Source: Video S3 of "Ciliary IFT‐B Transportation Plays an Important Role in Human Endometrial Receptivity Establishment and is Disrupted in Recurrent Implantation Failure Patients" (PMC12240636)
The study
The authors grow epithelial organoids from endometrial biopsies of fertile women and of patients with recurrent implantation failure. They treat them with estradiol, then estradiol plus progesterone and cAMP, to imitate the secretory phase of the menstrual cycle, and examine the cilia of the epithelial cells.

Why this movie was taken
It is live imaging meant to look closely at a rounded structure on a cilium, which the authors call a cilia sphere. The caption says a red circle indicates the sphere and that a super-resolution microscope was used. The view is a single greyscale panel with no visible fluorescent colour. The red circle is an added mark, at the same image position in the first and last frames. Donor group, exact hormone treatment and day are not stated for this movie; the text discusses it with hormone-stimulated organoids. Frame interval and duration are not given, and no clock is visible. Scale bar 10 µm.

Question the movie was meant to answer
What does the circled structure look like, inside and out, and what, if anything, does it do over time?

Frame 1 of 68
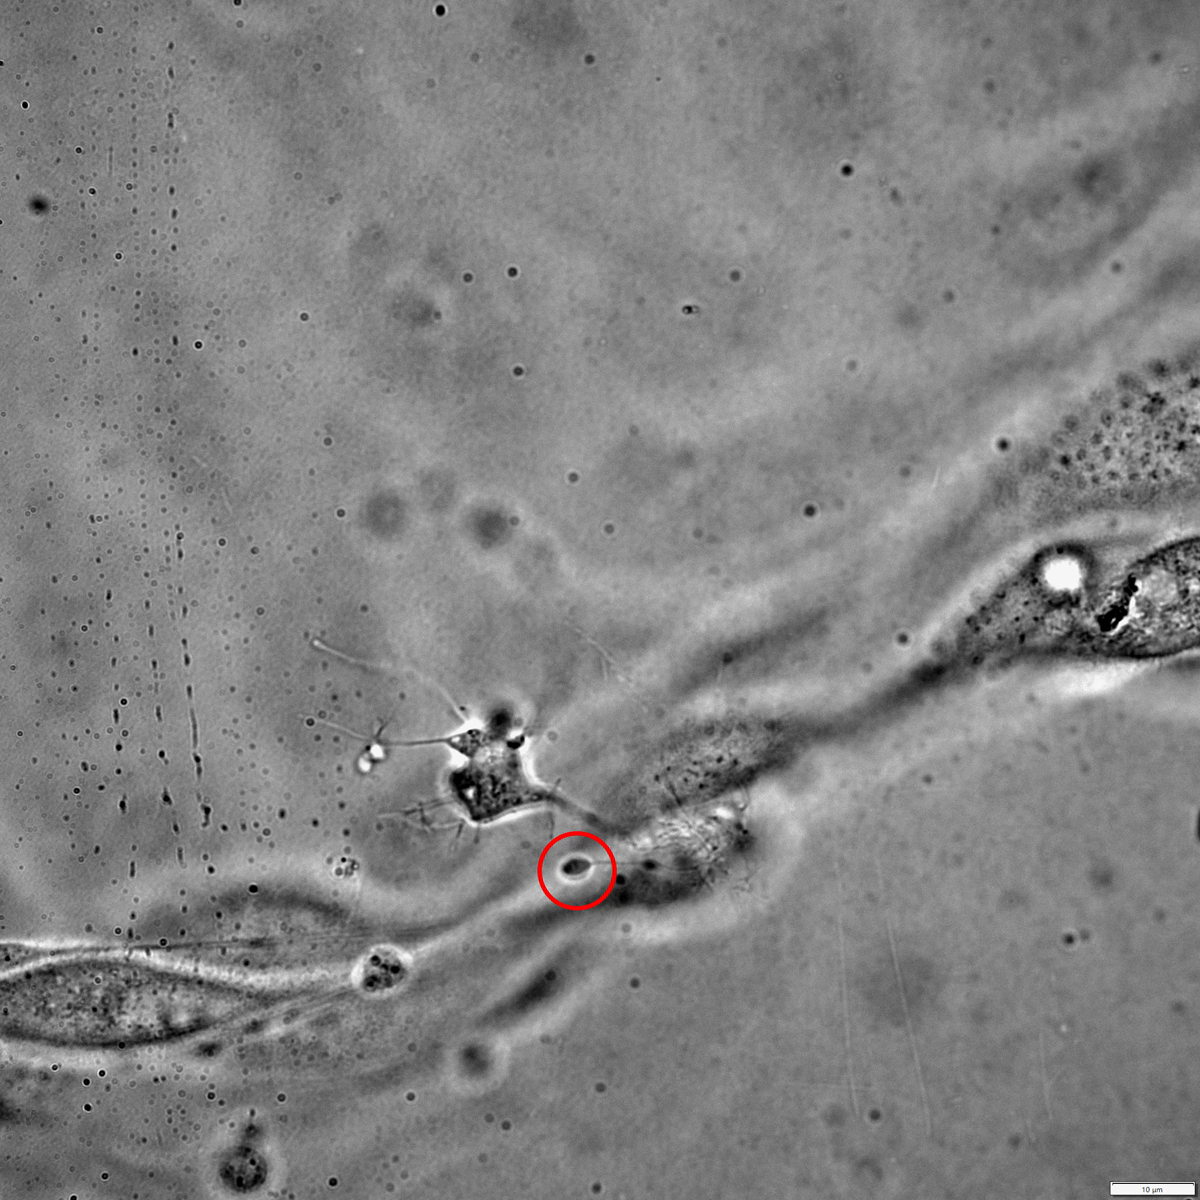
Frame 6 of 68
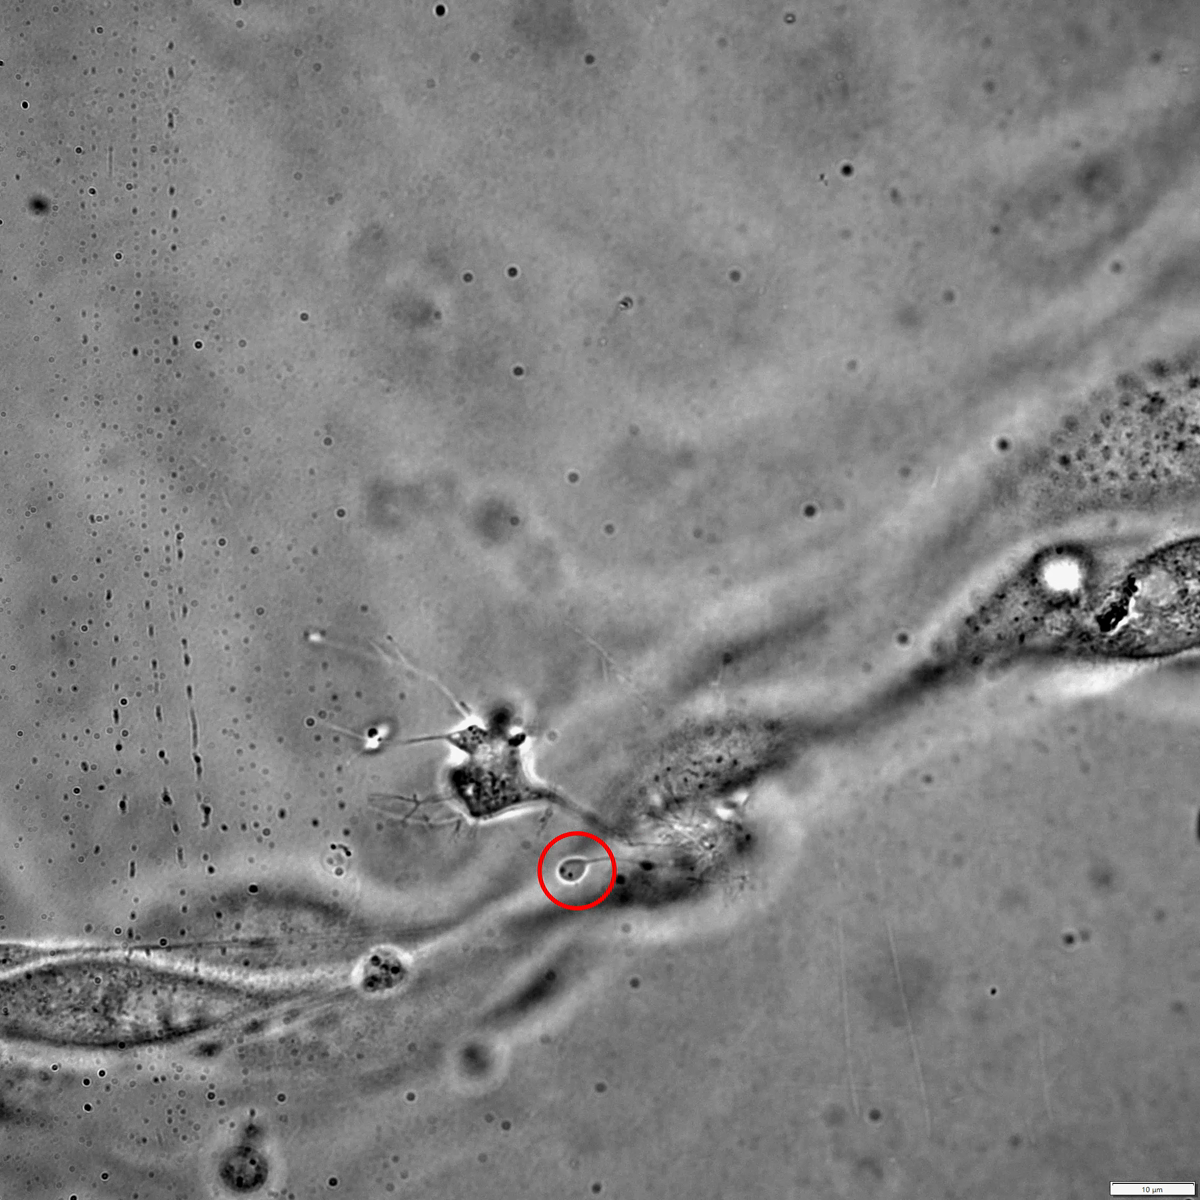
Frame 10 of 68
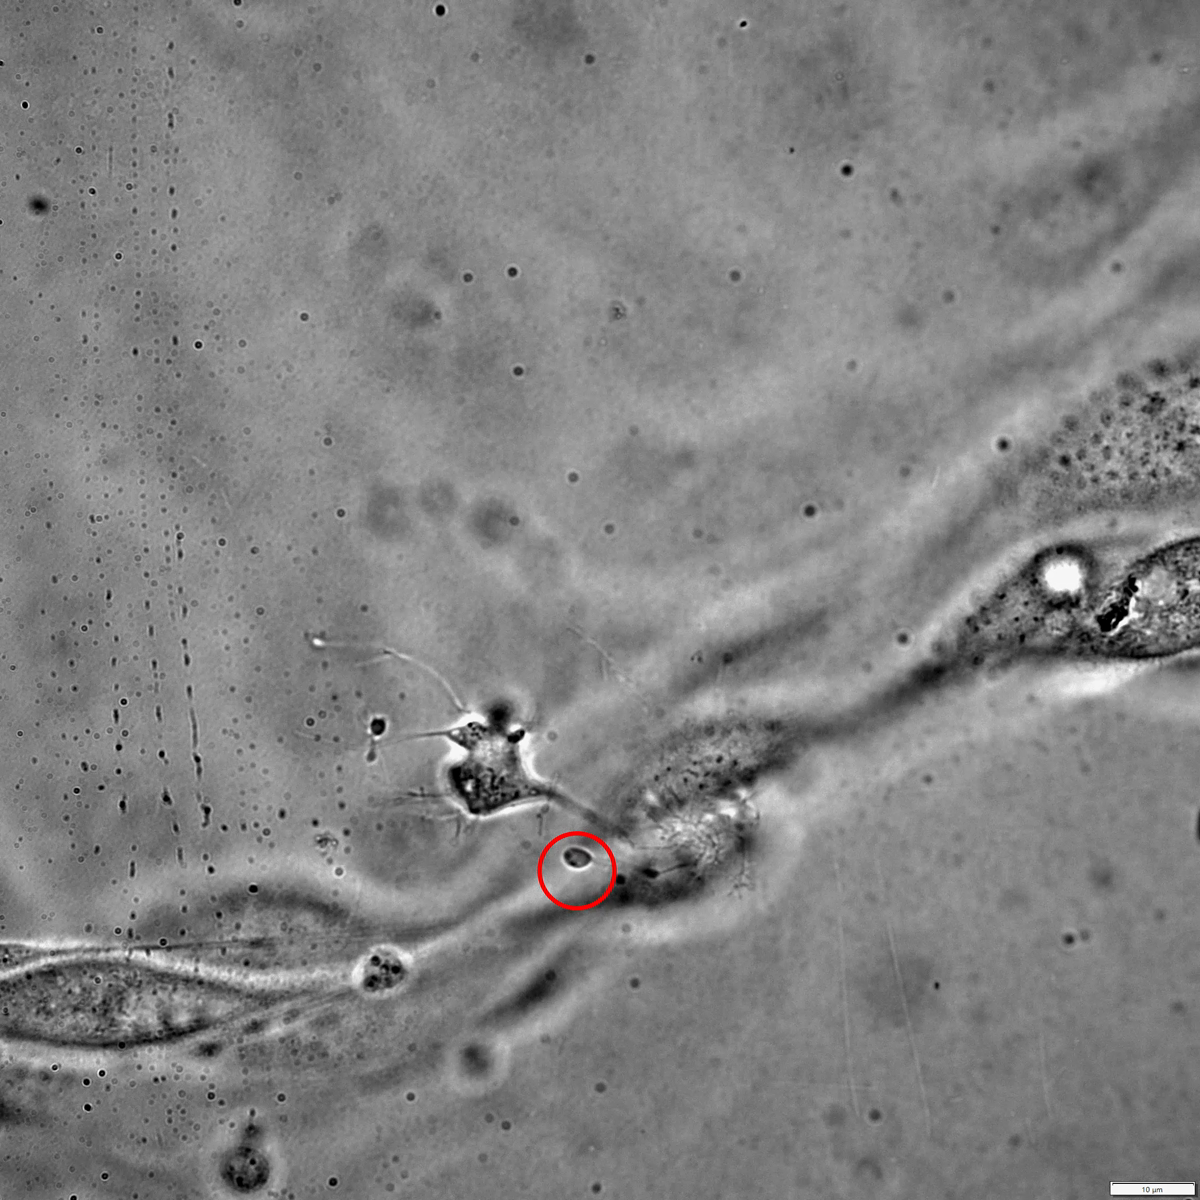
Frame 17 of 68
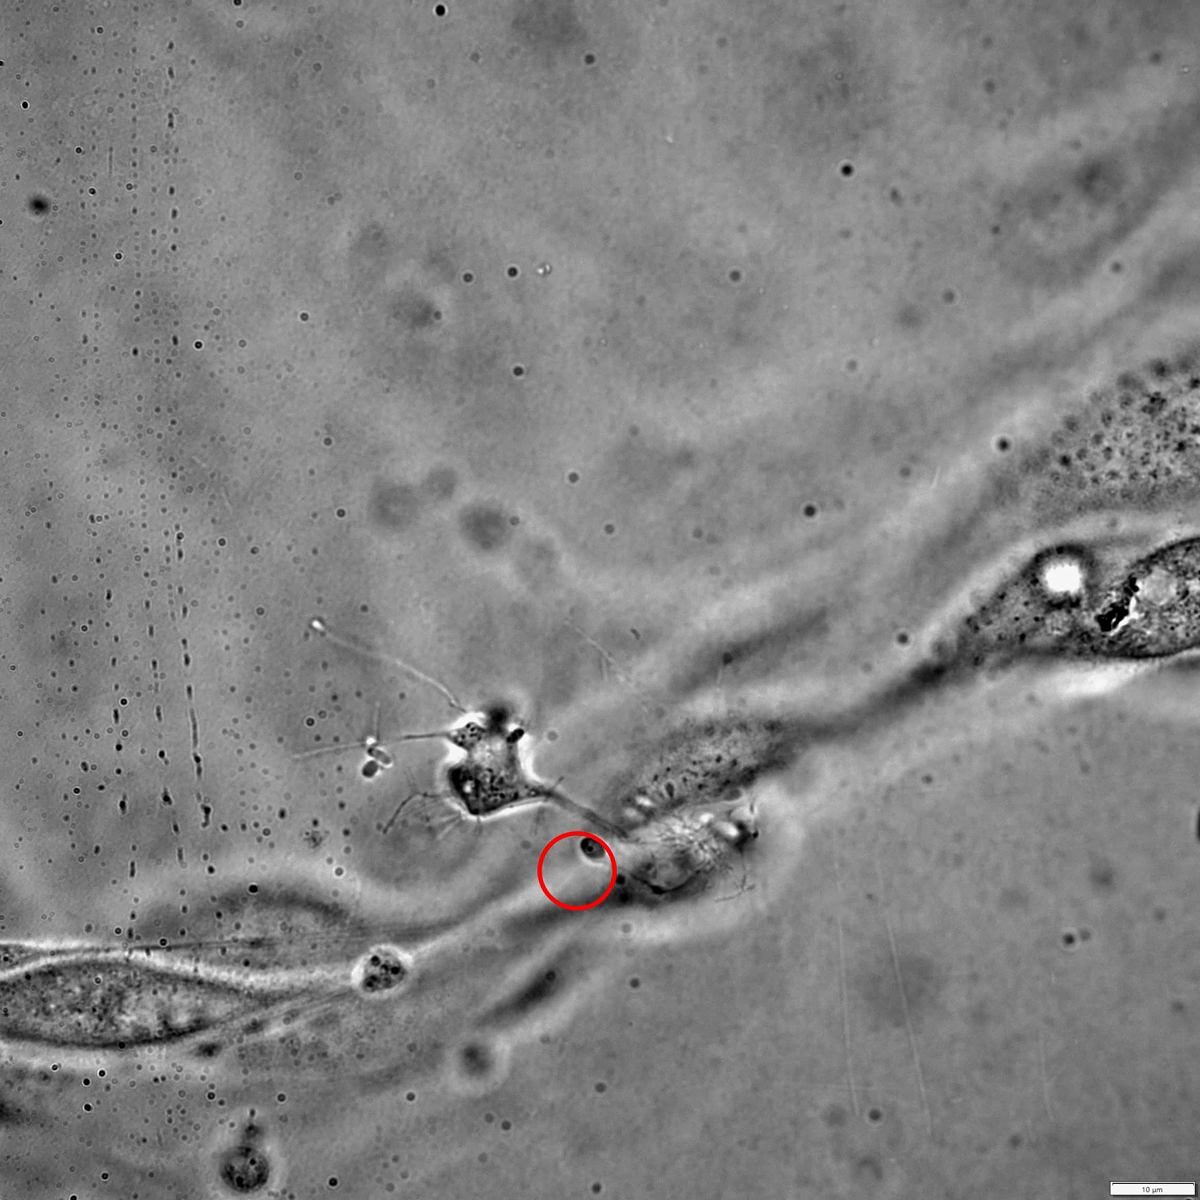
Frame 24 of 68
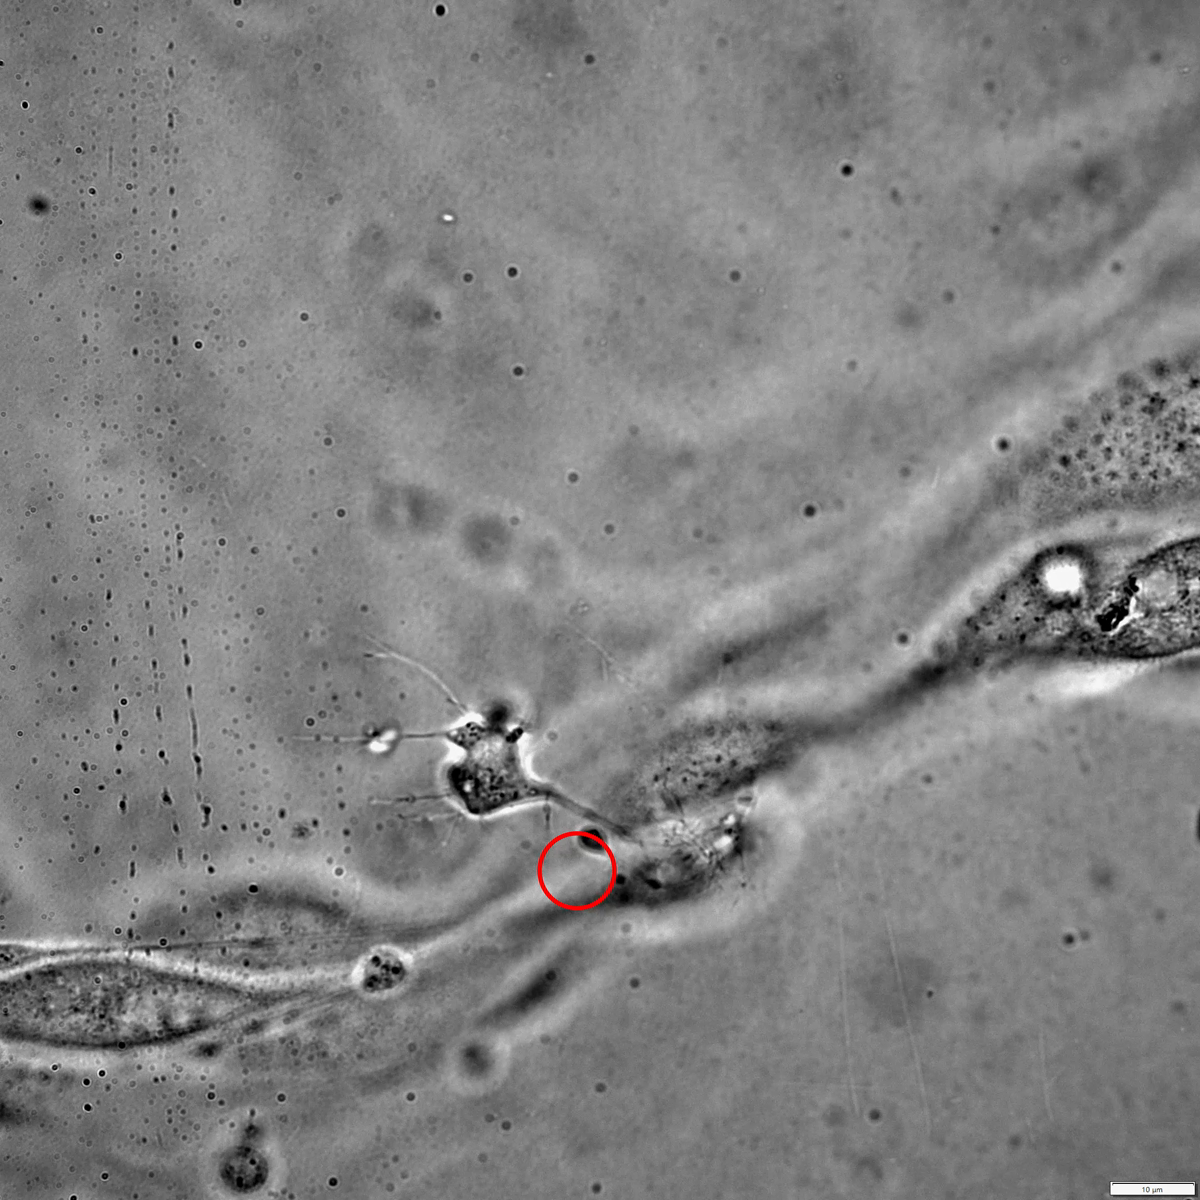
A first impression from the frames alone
The 'cilia sphere' is a tip swelling on a long beaded tether, closer to a migrasome or filopodial bulb than to a typical motile cilium. Seen: a smooth body of about 3 by 2 µm tapers into a fine thread with a second swelling about 9 µm away. At some frames the thread continues toward the hair-like projections, giving at least 12 µm, and it swings loosely with no resolved stroke. Known, as cited in the notes: endometrial motile cilia are reported as 4 to 8 µm, and migrasomes of 0.5 to 3 µm form on retraction fibres. Inference: the structure may be a membrane swelling on a retraction fibre or filopodium, or an unusually long cilium with a swollen tip. Either would matter, because the study treats the sphere as ciliary.

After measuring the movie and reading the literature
"Cilia sphere" hangs on a long beaded thread
In the one example filmed, the body that the authors call a cilia sphere is a 3 by 2 micrometre sac with one or two visible granules on a limp, beaded thread, about 15-17 micrometres long in all, which looks more like a swelling on a thin cell-surface fibre than a usual endometrial cilium, although no marker was imaged to prove it.

What this movie cannot answer comes first. It has no tubulin, actin or TSPAN4 label, no visible base and no known frame interval, and it shows one circled body. Whether that body is ciliary stays untested.

What is seen is clear. The body is a smooth sac, 3.3-3.7 by 1.9-2.4 µm in 11 frames, with one or two granules that shift inside it. The authors' report of vesicles is fair, although 'numerous' is more than I can resolve. The sac tapers into a thread of about 7 µm to a dark node (6 frames), then about 5 µm more to a dot near a tuft of fine projections (3 frames). The whole is about 15-17 µm. Body and node stay 9.4 ± 0.4 µm apart while the body wanders over 4 by 7 µm. It behaves as a limp leash.

Endometrial motile cilia are reported as 4-8 µm. Y-shaped projections appear on the neighbouring cell in at least 5 of 14 sampled frames, and star-shaped ends at the tuft of the circled body's cell. Cilia do not branch, so other protrusions are probably present; I judged this by eye, and crossing fibres could imitate it. In S4, one clear tubulin ring about 2 µm across sits on a stalk of about 3.5 µm, unlike the S3 sac, which shows no loop.

Several results speak against a non-ciliary reading. Fig S6 has tubulin- and IFT-positive spheres, at least one comparable in size or larger by eye. Cilia up to 16 µm exist in human efferent ductules. The tuft at the far end may be ciliary. Debris motion suggests roughly one second per frame, which would alias a 5-7 Hz beat, and an immotile cilium would sway too.

The observation is confirmed for 1 of 1 body. The interpretation is partly supported: a swelling on a filopodium, retraction fibre or tether is my preferred reading (about 60 %), a long or ballooned cilium is possible (about 25 %), and damage or debris remains (about 13 %). The nearest opened description is the migrasome, matching in size, position and contents; migration, the defining step, is not shown. The other three movies show no such body in sampled frames, but none is a fair test.

The paper cites S3 only for vesicles and the tether was not found in the text or figures opened. The useful point is narrow: this live example does not by itself show a cilium. Tubulin or ARL13B with actin and TSPAN4 on the same stalked body would decide.

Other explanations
1. Unusually long, detached or ballooned cilium, about 25 %. For: far end meets a tuft; Fig 3 and S6 show swollen or tubulin/IFT-positive spheres on cilia; long cilia exist in other tissues. Against: length for endometrium, mid-thread swelling, no visible axoneme or loop in the body, limp motion. Motion is weak evidence: debris MSD of about 0.8 µm² per frame suggests very roughly 1 s per frame if the fluid is watery, too slow to sample a 5-7 Hz beat. An immotile cilium would also sway.
2. Bleb or tether on a damaged cell, or debris on a thread, about 13 %. For: free debris, shrunken granular neighbour. Against: the body tapers into the thread and stays about 9.4 µm from the node. Overlaps with the best explanation.
3. Imaging artefact, about 2 %. Drift below 1 px; fixed dots shared with S1 (correlation 0.76 at zero shift) are optical dirt and do not move as the body does.

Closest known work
Nearest opened: PMC11473597. Migrasomes are about 2 µm, form at ends or branch points of retraction fibres, and often hold small vesicles or damaged mitochondria. Same: approximate size, end-of-fibre position, contents. Differs: needs migration and hours; neither is shown here.
PMC11639810 (opened): endometrial motile cilia 4-6 or 8 µm. Differs: this contour is about twice that; longer cilia exist in other tissues.
PMC12240636 (source, opened): names the body and its vesicles.
Abstract only: PMC9950420 (retraction-fibre swellings), PMC8500422 (bulged ciliary tips, favours the ciliary rival).
Left as new: only the measured tether of this one body in a hormone-organoid movie, and the doubt it raises about its label. One search for endometrial migrasomes showed no endometrial report among the hits; that is not proof of absence.

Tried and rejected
First segmentation found the drawn circle (8.54 µm each frame) and was redone. First thread tracing strayed onto the circle and static granules, giving 7-16 µm for the first segment, and was redone with masks; frame 43 was not retraced. Node tracker missed in frame 1, excluded from the distance statistics. Beat search found no peak but cannot exclude aliasing. Branch persistence was not tracked. Two searches for swollen or coiled (paddle) cilia found no matching paper. S4 inset scale from its own bar (0.1 µm/px) is about 10 % uncertain because the bar is only 20 px long. Debris timing is an order-of-magnitude guess.

